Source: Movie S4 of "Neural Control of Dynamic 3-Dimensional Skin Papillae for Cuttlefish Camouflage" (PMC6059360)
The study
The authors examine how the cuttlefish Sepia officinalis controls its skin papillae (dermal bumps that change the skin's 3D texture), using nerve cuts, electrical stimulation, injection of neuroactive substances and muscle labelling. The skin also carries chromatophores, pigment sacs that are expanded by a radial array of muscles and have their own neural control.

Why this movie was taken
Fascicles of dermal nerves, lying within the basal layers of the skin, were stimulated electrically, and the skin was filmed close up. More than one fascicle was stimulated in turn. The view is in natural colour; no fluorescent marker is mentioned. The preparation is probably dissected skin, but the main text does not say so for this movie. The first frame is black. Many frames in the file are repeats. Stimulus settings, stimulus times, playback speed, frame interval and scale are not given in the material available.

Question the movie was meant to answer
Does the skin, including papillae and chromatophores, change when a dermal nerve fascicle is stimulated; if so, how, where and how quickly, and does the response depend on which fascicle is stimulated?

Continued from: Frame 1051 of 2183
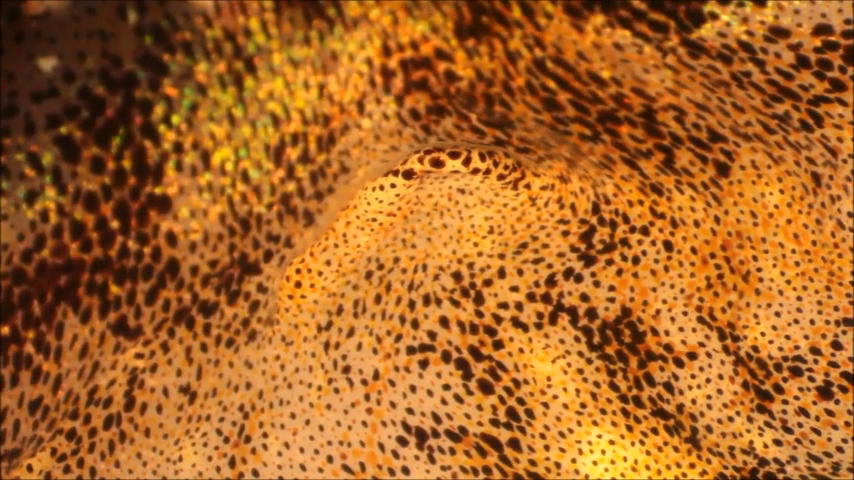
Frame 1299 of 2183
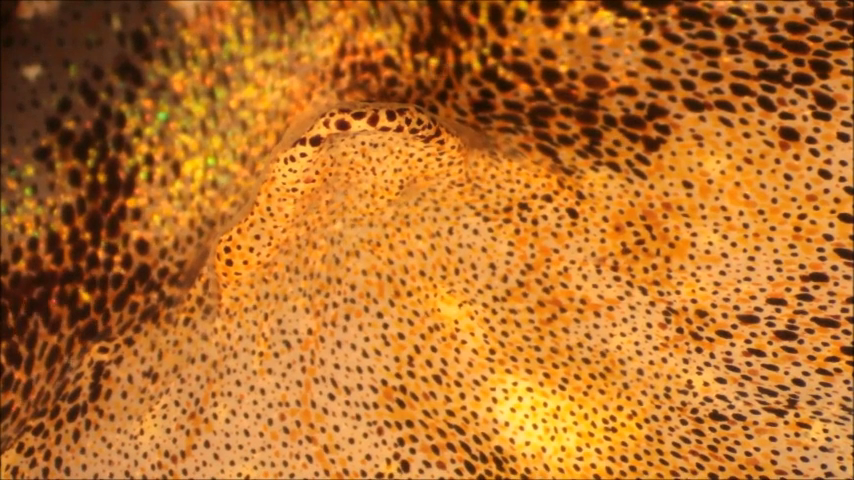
The chromatophores in the clusters below and to the right of the papilla stay contracted for most of this interval, then release together. Their brown sacs recoil to separate dots across the lower face and near flank in one late step, from about half the near flank's surface to a tenth within some 40 frames. Such synchrony suggests a shared loss of motor drive, but probably not the end of stimulation: in the dark skin to the left, sacs keep flickering about every 17 frames before and after this release, as expected of pulsed nerve drive (PMC3069962). These units may instead have dropped out through failing conduction, transmission or shared fatigue. The crest's sacs stay broad, as do many behind the papilla.

The papilla begins moving well before that release. With the skin on its right, it shifts toward the darker left-hand skin, whose far part barely moves; its shoulder steepens and seems to overhang. Its base narrows by about 14% between the left margin and the pale patch on its right, while the margin-to-crest length changes only about 3%. That fits slow dermal muscle squeezing the base, which would push the top up, though lean or mantle muscle could foreshorten it. The relief then survives the colour loss, again separating the two systems.

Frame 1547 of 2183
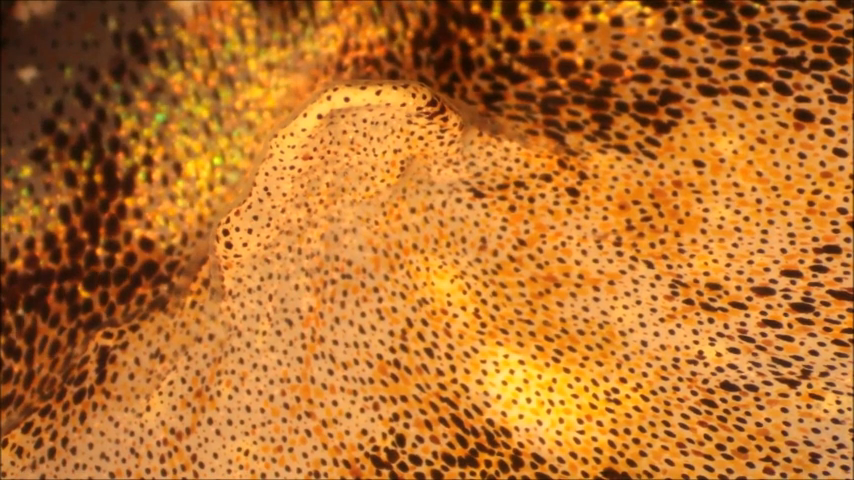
The chromatophores on the papilla's crest now lose tension in one quick step, while the papilla and the skin below it keep moving slowly. The crest's brown sacs stay broad for the first third or so of the interval, then recoil together to dots and uncover pale tissue. Their radial muscles have probably lost a shared motor drive, well after the lower face released. The left-hand dark skin still flickers throughout, so pulses are probably still reaching other units; the crest's unit seems to have dropped out on its own. The sacs at the crest's right end stay broad and crowded in rows, and those behind the papilla remain expanded, so separate units still hold.

The papilla shows no matching step. Its crest and face creep toward the skin behind, which moves much less, its left margin bulges more and its base narrows a few percent further. Slow dermal-muscle contraction could be raising or leaning it, but the skin below travels a similar distance, so broader skin or mantle muscle probably contributes. Near its right base, a pale crease lined by crowded, slightly broader sacs suggests local folding, perhaps with minor radial-muscle recruitment. The expanded cluster below mostly moves into view, though its sacs also broaden modestly, so slight new drive is possible.

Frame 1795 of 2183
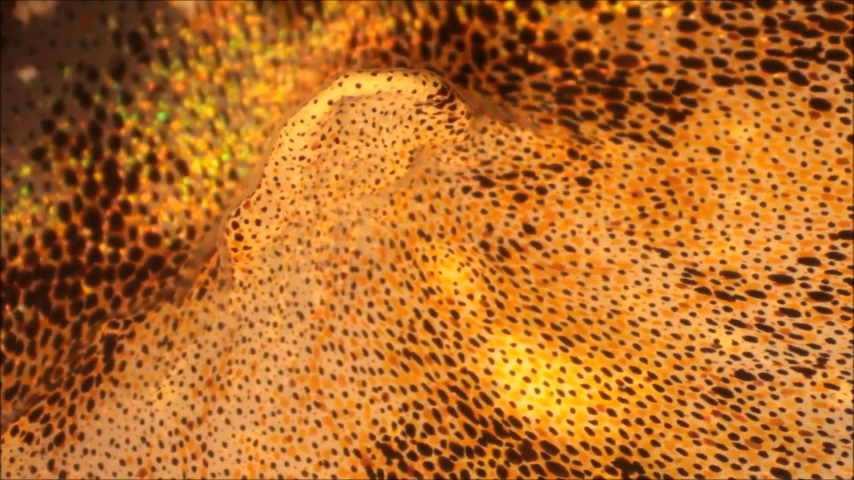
Chromatophores outside the papilla slowly gain tension. Scattered brown sacs near the papilla's right base swell from dots into broad ovals; pigment there roughly triples, climbing throughout the interval and fastest in its second half. Sacs in the cluster below enlarge too. The gradual, patchy climb, with individual sacs far ahead of their neighbours, suggests slowly rising tonic contraction from residual axon firing or the muscles' own activity rather than a strong new volley, though a weak stimulus remains possible. It resembles the slow regain after the first trial, but here it proceeds while the left-hand dark skin still flickers, so pulsed drive elsewhere has probably not ended. It also supports the earlier hint of minor recruitment near the basal fold. The crest and most of the papilla's face stay dotted, so their units receive little of this drive.

The papilla remains raised and its base stays narrowed. Its left margin retreats from the dark skin while the skin below shifts the same way, reversing part of the earlier leftward lean. The crest also creeps a little farther over the skin behind. Slow relaxation of broader skin or mantle muscle is likely, with papilla contraction persisting, but tilt could mimic the crest's advance.

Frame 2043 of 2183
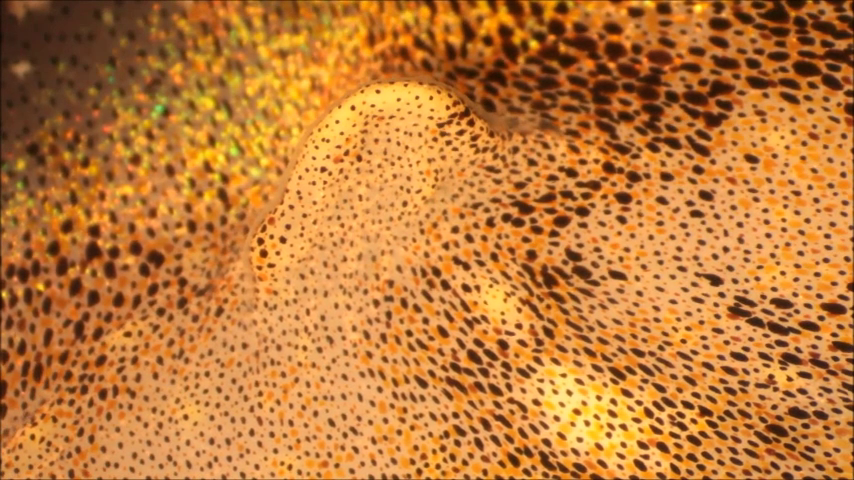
The system loses one shared chromatophore drive while another group keeps gaining tension. In a quick step early in the interval, the dark skin left of the papilla and the cluster below it pale together as brown sacs recoil to separate spots, and the left-hand flicker stops. That combination suggests the pulsed stimulus has ended, though it is unmarked. Orange sacs right of the papilla begin shrinking at the same moment, from a nearly continuous wash to small dots, although the brown sacs among them were already small. These orange units were therefore truly expanded, not just unmasked, and lost the same drive; in this species single motor neurons tend to supply one colour (PMC13345625).

Against this, brown sacs near the papilla's right base continue their slow swelling straight through the step, and those behind it stay broad. Their tension must have a source separate from the lost drive, perhaps local tonic activity.

The papilla remains raised, with a rounder crest and a fainter crease on its face. Its base, narrowed until now, widens again by about a tenth, starting as the sacs release but taking several times longer, while its margin-to-crest length hardly changes. The muscle squeezing the base was therefore probably under the same nerve drive, and is easing slowly without letting the papilla collapse. Broader skin or mantle muscle could contribute, because skin below and to the right also drifts back.

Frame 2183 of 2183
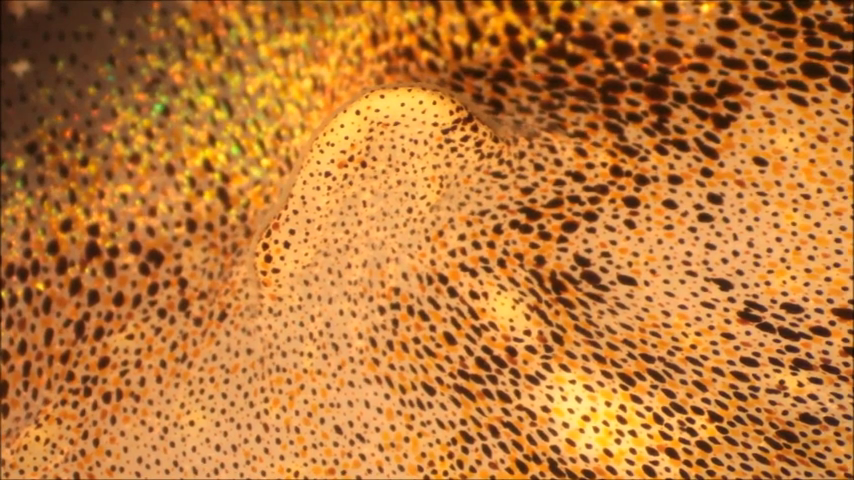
The skin is settling rather than answering a new volley. Chromatophores hold most of the pattern left after the last loss of drive: the papilla's face stays dotted, while brown sacs behind it and near its right base stay broad. Those near the base and on the neighbouring flank are still swelling, more slowly at the base, so resting tone is still recovering and has not reached a plateau. A few single sacs there widen briefly and recoil alone, so single units can fire or contract outside any patch-wide drive; the patch-wide rhythmic flicker does not return.

The papilla's crest draws back slightly from the skin behind, reversing some of its forward creep. Skin to its right drifts the same way while far-left skin barely moves, so relaxation of broader skin or mantle muscle remains likelier than papilla collapse, though slight lowering is possible. Its base has stopped widening to any clear extent.

The papilla is still raised at the end, through several rapid colour changes. Across the two apparent trials, different chromatophore patches responded, fitting fascicle-specific territories. The slow narrowing and re-widening of its base tracked the second drive, but unmarked stimuli and the oblique view leave nerve-evoked papilla erection and its latency unproven here.

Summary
Cuttlefish skin changes colour and relief with separate muscles. Radial muscles pull chromatophore sacs into discs, which recoil elastically, while dermal muscles are known from other work to raise papillae. The papilla was already raised when skin first appeared (by 315). In the first apparent trial, brown sacs on its upper face, flank and left-hand skin expanded from about 317 and flickered rhythmically while dark. Skin below and right of it instead relaxed below its resting level by 395. The dark patches released together between about 709 and 759. Sacs beyond the right flank then slowly re-expanded to 915.

After a probable cut at 919, a different map responded from about 957: brown sacs left of and below the papilla, and orange sacs to its right. Crest sacs switched on near 1000. While the left-hand skin kept flickering, other units dropped out separately: the near flank at about 1217–1257 and the crest at about 1385–1421. The left-hand brown sacs and the orange sacs began releasing together near 1857, and the flicker stopped. The papilla's base narrowed by nearly a fifth between about 1050 and 1670, then re-widened by about a tenth after that release. It stayed raised at 2183.

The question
The movie answers this partly. Chromatophores change in rapid, patchy steps (315–327, 955–967), consistent with direct motor drive. Stimuli are unmarked, but the rhythmic flicker confined to darkened patches, as pulsed nerves produce in squid (PMC3069962), suggests drive from about 317 to 711 and 957 to 1857. Absolute latency stays unknown without a frame interval. Different patches respond in the two apparent trials: the upper face darkens in the first and mostly stays dotted in the second. That supports fascicle-specific territories, although fascicle identity, electrode position and strength are unmarked. For papillae, the best evidence is the slow base narrowing that eases when the second drive ends. No flat-to-raised transition appears, and tilt or broader skin or mantle muscle could contribute.

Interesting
1. Some skin ended each response paler than it began, then slowly regained tone. In the first trial, skin right of and below the papilla fell from about 45% pigmented to 12% during the drive itself, and flank sacs later crept back toward their resting size (759–915). The undershoot is clear; its cause is not. Serotonin retracts sacs in this species (PMC10030679), so mixed axons are possible, as is loss of tonic firing. Stimulating with serotonin receptors blocked, then with axons blocked, would separate these.

2. Units dropped out one by one while neighbouring skin still flickered (1217–1257, 1385–1421). This could mean failing conduction or fatigue within separate motor units, the crest having its own. I am fairly confident of the separate timing, less of the cause. Recording from the fascicle while tracking single sacs would test it.

3. Orange sacs right of the papilla expanded with the second onset (955–967) and shrank with its apparent end (1857–1957), while brown sacs among them stayed small. This suggests colour-specific motor drive, for which cuttlefish evidence exists (PMC13345625). I am fairly confident, because onset and offset agree. Measuring both sac types during graded single-axon stimulation would test it.

